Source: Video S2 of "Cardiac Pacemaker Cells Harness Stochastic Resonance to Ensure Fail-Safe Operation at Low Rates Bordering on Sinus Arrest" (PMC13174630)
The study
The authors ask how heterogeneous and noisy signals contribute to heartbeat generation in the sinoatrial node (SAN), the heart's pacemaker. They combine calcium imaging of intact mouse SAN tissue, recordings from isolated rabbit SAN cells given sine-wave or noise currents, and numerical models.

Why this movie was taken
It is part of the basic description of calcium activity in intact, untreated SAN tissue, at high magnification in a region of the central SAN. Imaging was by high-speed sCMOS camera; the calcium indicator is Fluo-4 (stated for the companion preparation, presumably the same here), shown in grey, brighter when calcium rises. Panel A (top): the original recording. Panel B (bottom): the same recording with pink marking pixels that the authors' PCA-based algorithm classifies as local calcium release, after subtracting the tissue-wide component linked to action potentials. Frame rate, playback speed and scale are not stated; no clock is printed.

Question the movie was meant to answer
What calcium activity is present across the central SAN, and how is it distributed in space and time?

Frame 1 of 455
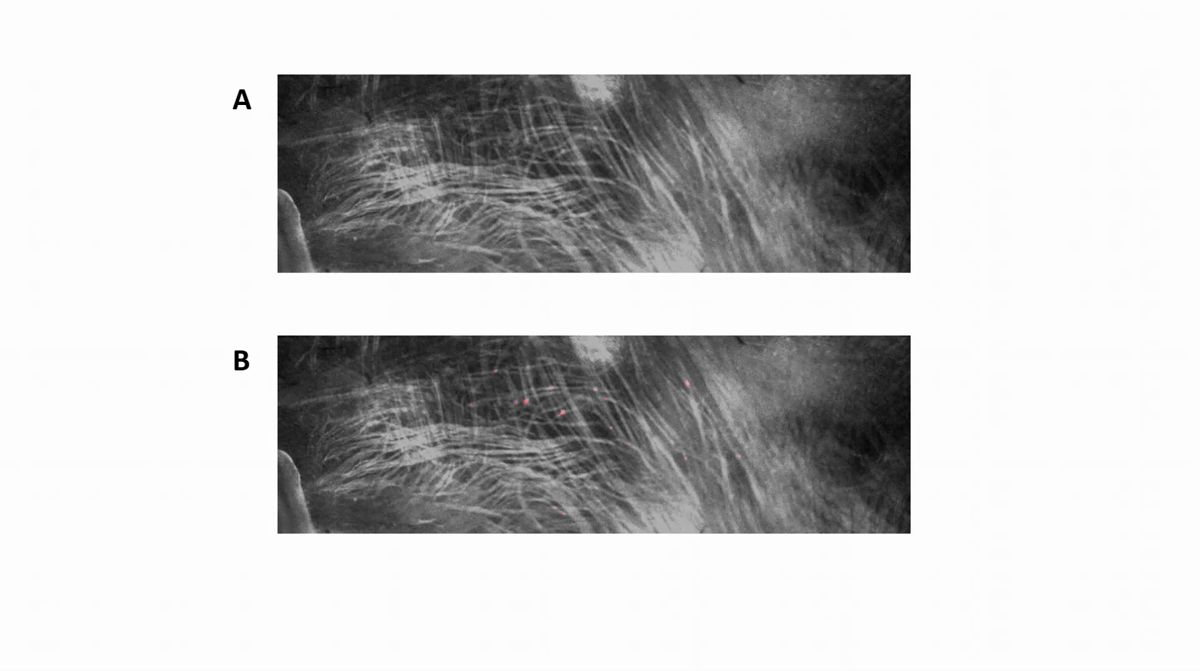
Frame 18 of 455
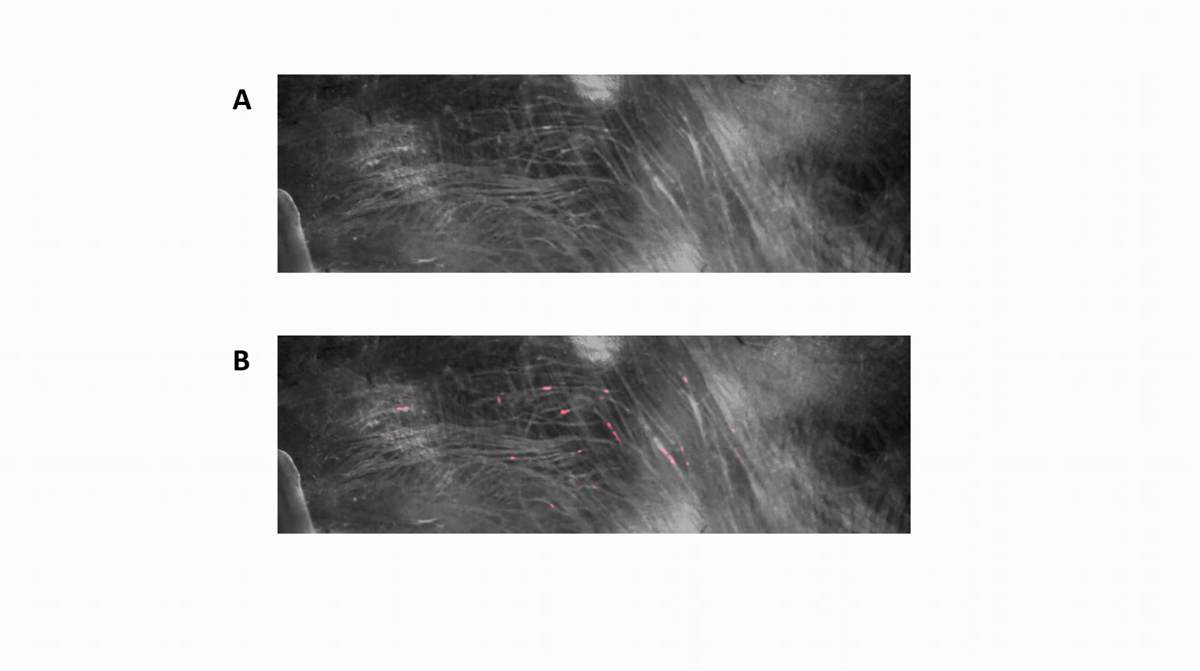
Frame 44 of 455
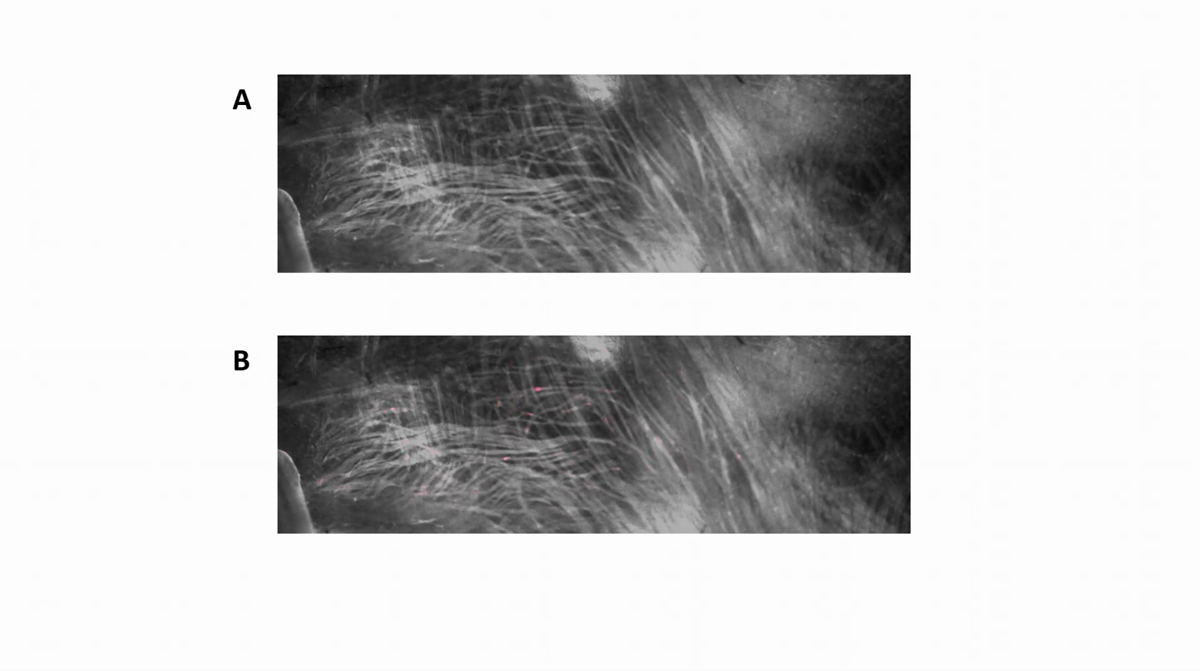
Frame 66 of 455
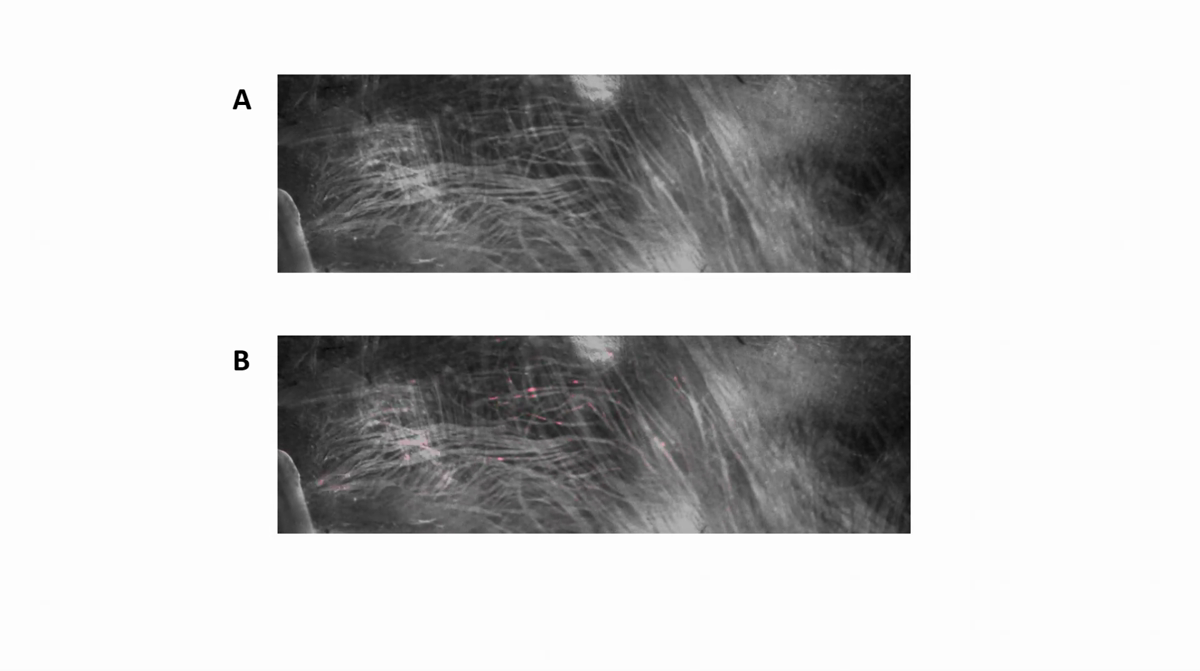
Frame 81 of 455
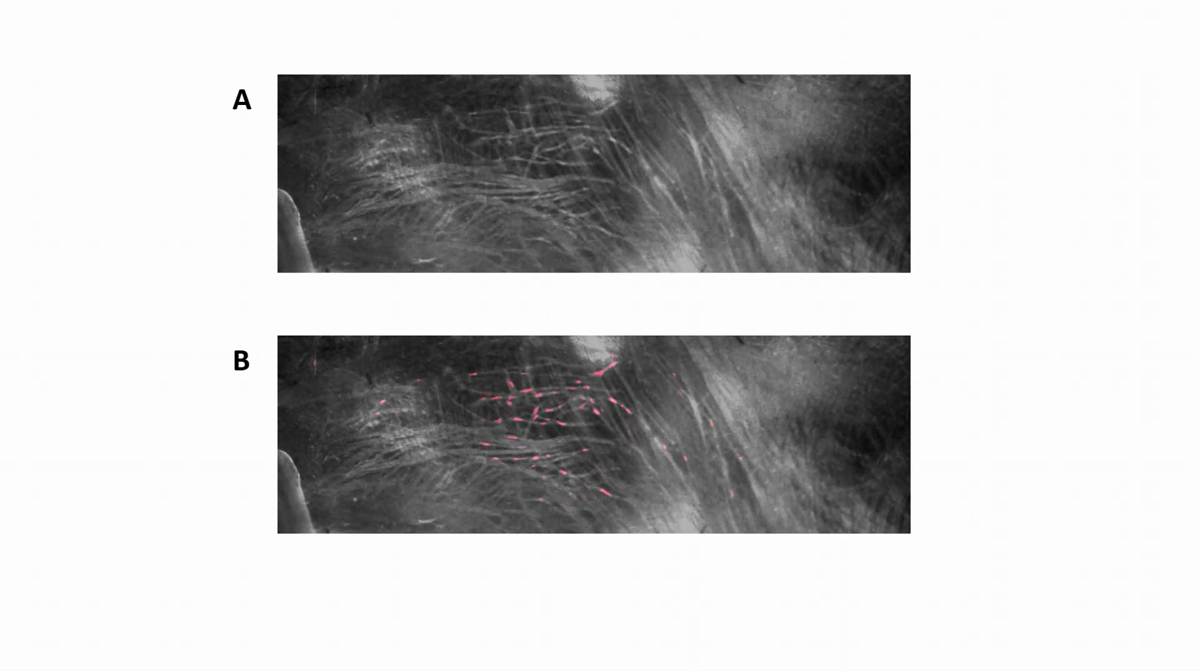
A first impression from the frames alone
A small patch alternates strong and weak calcium in every beat, and may be following the heart at 2:1. Seen: the patch holds a long bright streak in every second beat (for example around frames 13, 52, 104, 144, 195, 247, 286, 338, 377 and 429) and carries little excess in the beats between, while the overall rhythm does not visibly alternate. The strong streak lasts through most of a cycle. The notes read this as calcium-release alternans. A second explanation deserves equal weight: the cells may be excited only every second beat because of local 2:1 conduction block, so the weak beat could be largely a missed response. Both are inference; the alternation itself is seen. Sustained local alternation in untreated pacemaker tissue at a steady rhythm is not mentioned in the background.

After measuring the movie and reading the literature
Pacemaker spots alternate strong and weak calcium beats
In steadily beating heart-pacemaker tissue, dozens of roughly cell-sized spots give a large calcium pulse on one beat and a small one on the next, with about half of the strongly alternating area on each beat, so the tissue average hides it.

Each heartbeat sends a flash of calcium through the pacemaker tissue. The first reader saw one patch brighten on every second beat. The raw panel confirms it: over 19 beats the patch rises by about 23 grey levels, then about 12, without a slip, while neither the rhythm nor the tissue average alternates.

The patch is not alone. Of 67,198 active pixels, 7,221 put most of their beat-to-beat variation at exactly two beats, against about 3 in shuffled beats. They include 98 domains of roughly cell size or smaller, 54 in one phase and 44 in the other. Domains defined on the first ten beats kept their phase in the next nine in 67 of 69 cases. The opposite phases cancel, which is why the average looks steady.

It recurs in three of four other movies: both tissues of Video 3, one of Video 4, and Video 1, where other rhythms are nearly as common. It is absent from the other tissue of Video 4, and Video 5 is too short to test.

The cause is not shown. No voltage was recorded and this is widefield light, so neighbours could lend a silent cell a small flash. Two tests divide the possibilities. First, strong and weak beats diverge after a shared upstroke: the difference lags by more than one frame in 69 of 98 domains. Second, the weak flash exceeds a non-alternating surround in 50 of 98 domains, but falls below it in 29 and is undecided in 19. This favours graded calcium alternans in about half and leaves room for cells that respond only every second beat. The reader's own patch is in the ambiguous group: its core's weak rise is 6.3 against 13.8 around it, and after subtraction only strong beats carry a slow event. There 2:1 response is at least as likely. Motion is unlikely but not excluded for every strand: period-two shift is at most 0.016 pixel, yet light around one strand is balanced.

The paper names slow waves, small releases and incoherent firing, not alternation. Figure S1E marks this patch as local release, but the trace plotted there comes from elsewhere; Figure 1C does not cross the patch. Part of the pink mask is this two-beat remainder, 38% even/odd biased against 23% by chance, but most pink is not. Cellular alternans in heart muscle is known. I found no report in spontaneously beating sinoatrial tissue, with one key paper unopened.

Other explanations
1) Local 2:1 response (block or missed firing) under 1:1 out-of-focus light. For: 29 of 98 domains below surround; the patch core; V1 mid and SAN6 domains nearly silent on weak beats. Against: 50 of 98 above a non-alternating surround, ratios graded. About 25% as main mechanism; about 50% for the patch. A mixture is likely.
2) Calcium waves or slow release locked to every second beat (the paper's low-frequency waves). For: tilted streaks in the patch kymograph, slow late event, and late divergence would also fit. Against: in domain averages the difference lies in the peak and decay of the transient, not late diastole. About 15%.
3) Alternating motion or focus. Against: shift <=0.016 px, fixed flank, patch total not balanced by surround. For: balanced light around L1, and this preparation may lack a motion blocker ('some preparations'). About 4%.
4) Sampling, compression or subtraction artefact. Against: raw panel, both phases at the same instant, non-alternating regions in the same frames, held-out 67 of 69, absent in SAN5. About 1%.

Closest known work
PMC4290493 (Hammer 2015, opened, passages): nearest opened; calcium kinetics differ between adjacent ventricular myocytes in intact mouse heart at steady state. It cites work on cellular calcium alternans in intact heart (Aistrup 2006; Hammer 2014b), which I did not read. Same: cell-scale heterogeneity, and alternans in intact heart known from the cited work. Differs: paced ventricle, averaged beats.
PMC8259512 (opened, passages): regular, irregular and burst-firing SAN cells; no alternans in passages returned.
PMC13037587 (opened, passages): beat-locked ATP signals in mouse SAN; no alternans in passages returned.
PMC13174630 (source, opened): as above.
PMC9665107 (Bychkov 2020): could not be opened; may describe such cells.
Abstracts only: PMC5655020 and PMC3390356, spatially discordant alternans in paced or perturbed hearts; PMC3877395, theory of discordant alternans from calcium fluctuations; PMC9855423, paced atrial myocytes.
Left as new, within this search: alternation at cell scale and in opposite phases in spontaneously beating SAN at steady rate.

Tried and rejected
Overlay-only alternation: rejected, raw trace alternates. One patch only: rejected. Alternating cycle length: rejected. Display clipping in patch: none. Wholesale 2:1 block: not supported by 50 of 98 domains, favoured by 29; open for the patch. Antiphase as a neighbour interaction: not supported, same-phase fraction 0.49-0.51 beyond 10 px; 0.21 below 10 px (24 pairs) is biased because touching same-phase pixels merge. My first draft counted 4 of 4 movies; corrected to 3 of 4, since Video 5 is not testable. An earlier comparison with an unrestricted ring gave weak>surround in 46% of domains; with non-alternating ring pixels and a test, 50 of 98. A check failed on memory; a check replaced it.

